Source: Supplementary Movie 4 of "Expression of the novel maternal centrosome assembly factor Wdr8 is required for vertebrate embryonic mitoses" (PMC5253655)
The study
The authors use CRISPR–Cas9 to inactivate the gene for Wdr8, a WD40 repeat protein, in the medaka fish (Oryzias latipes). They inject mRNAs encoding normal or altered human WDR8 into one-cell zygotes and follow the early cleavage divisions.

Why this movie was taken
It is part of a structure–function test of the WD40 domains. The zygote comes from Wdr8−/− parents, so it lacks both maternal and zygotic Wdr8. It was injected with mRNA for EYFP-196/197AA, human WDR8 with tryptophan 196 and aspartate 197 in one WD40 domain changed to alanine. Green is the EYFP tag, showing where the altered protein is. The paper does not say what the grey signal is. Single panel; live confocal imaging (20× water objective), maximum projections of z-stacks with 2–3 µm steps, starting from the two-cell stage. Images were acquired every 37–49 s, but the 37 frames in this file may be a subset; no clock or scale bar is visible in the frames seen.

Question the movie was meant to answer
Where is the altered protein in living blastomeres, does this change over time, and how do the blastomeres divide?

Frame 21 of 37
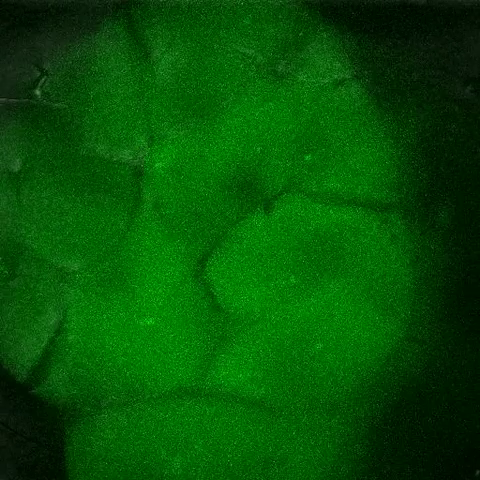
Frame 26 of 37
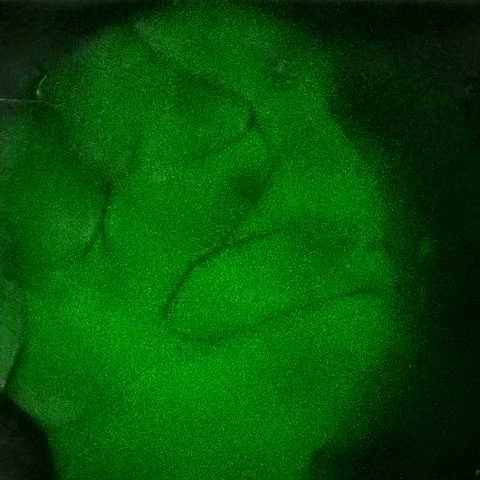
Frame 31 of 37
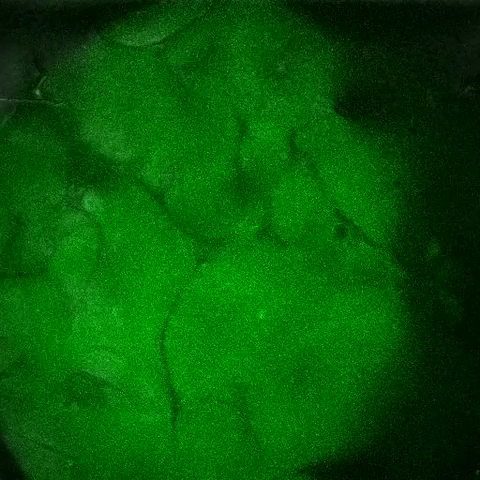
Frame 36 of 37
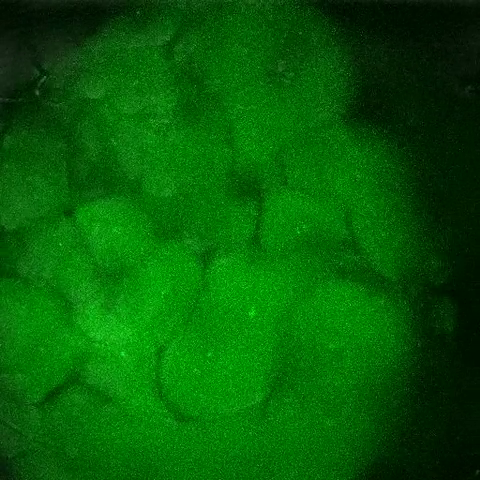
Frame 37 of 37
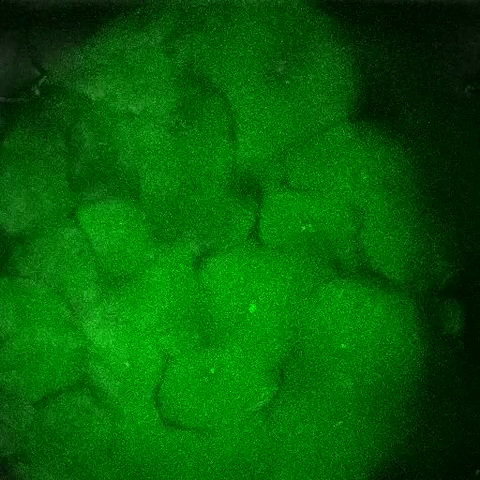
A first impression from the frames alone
Successive partitions vanish, and the merged territory is then re-divided along a new plane. Seen: most of the T partition fades in frames 22-26 while a cleft at the outer margin closes. The tongue's lower furrow then breaks up from its middle in frames 28-29, leaving a trace at the margin. By frames 33-36 a different boundary separates the central cell from a large neighbour. Inference: furrows may regress before abscission, letting centrosomes and nuclei pool and be repartitioned. Loss starting in the middle, with the outer end surviving, suggests a furrow that formed at the surface but was not sealed internally. Overlap in the projection could mimic this.

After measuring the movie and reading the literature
One mutant-embryo cell partition disappears; another only fades
In a fish embryo lacking a centrosome protein, one of four boundary segments between early cells is lost from view and does not come back, while another only fades and returns joined to its old ends, so most of the story is the division failure the authors already report.

First, the limits. The deciding tests (single z-planes, a membrane marker, dye passage, nuclear counts) cannot be run on these projections, so no regression or fusion is proved. Each condition is one embryo.

The embryo lacks Wdr8 and carries an altered, non-rescuing form. The first reader saw partitions vanish and the merged territory divide again on a new plane. I measured how dark each boundary is against its flanks, compared with boundary-free cytoplasm.

One of four segments followed is lost. The right arm of the T partition is clear in frame 22 (0.097) and at noise level in frame 23 (0.014); moving the endpoints does not change this. It does not return through frame 29; frame 30 is ambiguous because other furrows enter the search area. The left arm weakens from its inner end but stays above the early-frame null, and the stem is borderline. So 'most of the T partition fades' is right, 'vanishes' only for one arm. I favour a shallow furrow lost after incomplete division, about 60%.

The new-plane division is not supported in this movie. The tongue's lower furrow weakens from its middle in frames 28-30. But its outer remnant exceeds the same-frame null in 6 of 6 frames (28-33), its lower stub in 7 of 7, and even its middle in 5 of 6, failing at frame 29. The middle signal is small, but the tracked direction is the strongest of twelve in five frames and tied in the sixth. One bent boundary, faint during what looks like mitosis, is more likely (about 75%) than a new one. Against this, a whole-path measurement sits at null in frames 30-33.

Controls counsel caution. The furrow measured in each of two control movies also drops into the noise and returns, though yolk shadows make both measurements weak. The second Wdr8-null embryo (EGFP alone) loses a dark partition between frames 26 and 28 (0.104 to 0.017), and a weak upright furrow crosses its level in 34-36. This suits the reader's idea better than the assigned movie, but bright bands reach in from the old notches, so a partial return is not excluded.

The authors already report and count cytokinesis failure from the second cleavage, and Movie 3's caption says so. Fig. 4c ends before these events. Figures 1-5 are opened; none shows regression or re-division. Zebrafish mutants I read mostly fail to ingress.

What is left as new is small: the timing of one loss and one fade. Cause is untested.

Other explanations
R1 Tongue furrow truly regresses, cells merge and divide again on a new plane: about 20%. For: whole-path depth at null in 30-33, 40 degree swing, older tongue edge crisp in 27-32. Against: remnants and a faint directional middle persist.
R2 T right arm loss is a projection, focus or overlap effect, with membrane still present: about 35%. For: maximum projection, drift, and control furrows also dip to null and return (Movie 2 dark depth 0.068 at 24, 0.028 at 30, 0.085 at 42, 95% nulls 0.047, 0.041, 0.034). Against: neighbouring boundaries remain dark in the same frames and no return in 7 frames.
R3 Bleaching, saturation or spliced frames: under 2%.
R4 Nuclei and centrosomes pool and are repartitioned: cannot be tested.

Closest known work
Nearest: PMC5253655 (source, opened): same gene and embryo, cytokinesis failure counted. Left as possibly new: only the time course of one segment being lost and one fading and returning.
PMC2686166 (opened, passages): zebrafish Aurora B maternal mutant; furrows rudimentary, no adhesive membrane, syncytium; not formed then lost.
PMC3630083 (opened, passages): zebrafish birc5b; cites furrows that fail to maintain ingression when the passenger complex is lost, but its own mutants never ingress.
PMC7349700 (opened, passages): Dictyostelium; misplaced furrow fails when one portion is retracted; different organism.
PMC10834446 (opened, passages): medaka blastomeres without chromosomes still furrow; no regression in the passages read.
PMC7179931 (opened, passages): zebrafish irregular-cleavage mutants; no regression passage found.
PMC9016623 (abstract only): unilateral furrows in multinucleate Dictyostelium.

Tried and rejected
Row-wise tracking of the Movie 1 furrow failed because of yolk shadows, so 'same plane' there is by eye. Movie 1 same-frame nulls are wide: bright furrow 0.093 at 18 v 0.069 and dark 0.079 at 34 v 0.058 pass, but dark 0.075 at 30 only just passes 0.072; it is weak support. Movie 2 has yolk shadows and dips again at 40 (0.031 v 0.041). Counting nuclei from dark zones rejected: some may be droplets. 'All boundaries fade in mitosis' rejected for frames 27-32. My earlier statement that the middle of the tongue furrow is essentially at null was too strong. Eight literature searches found no direct match.

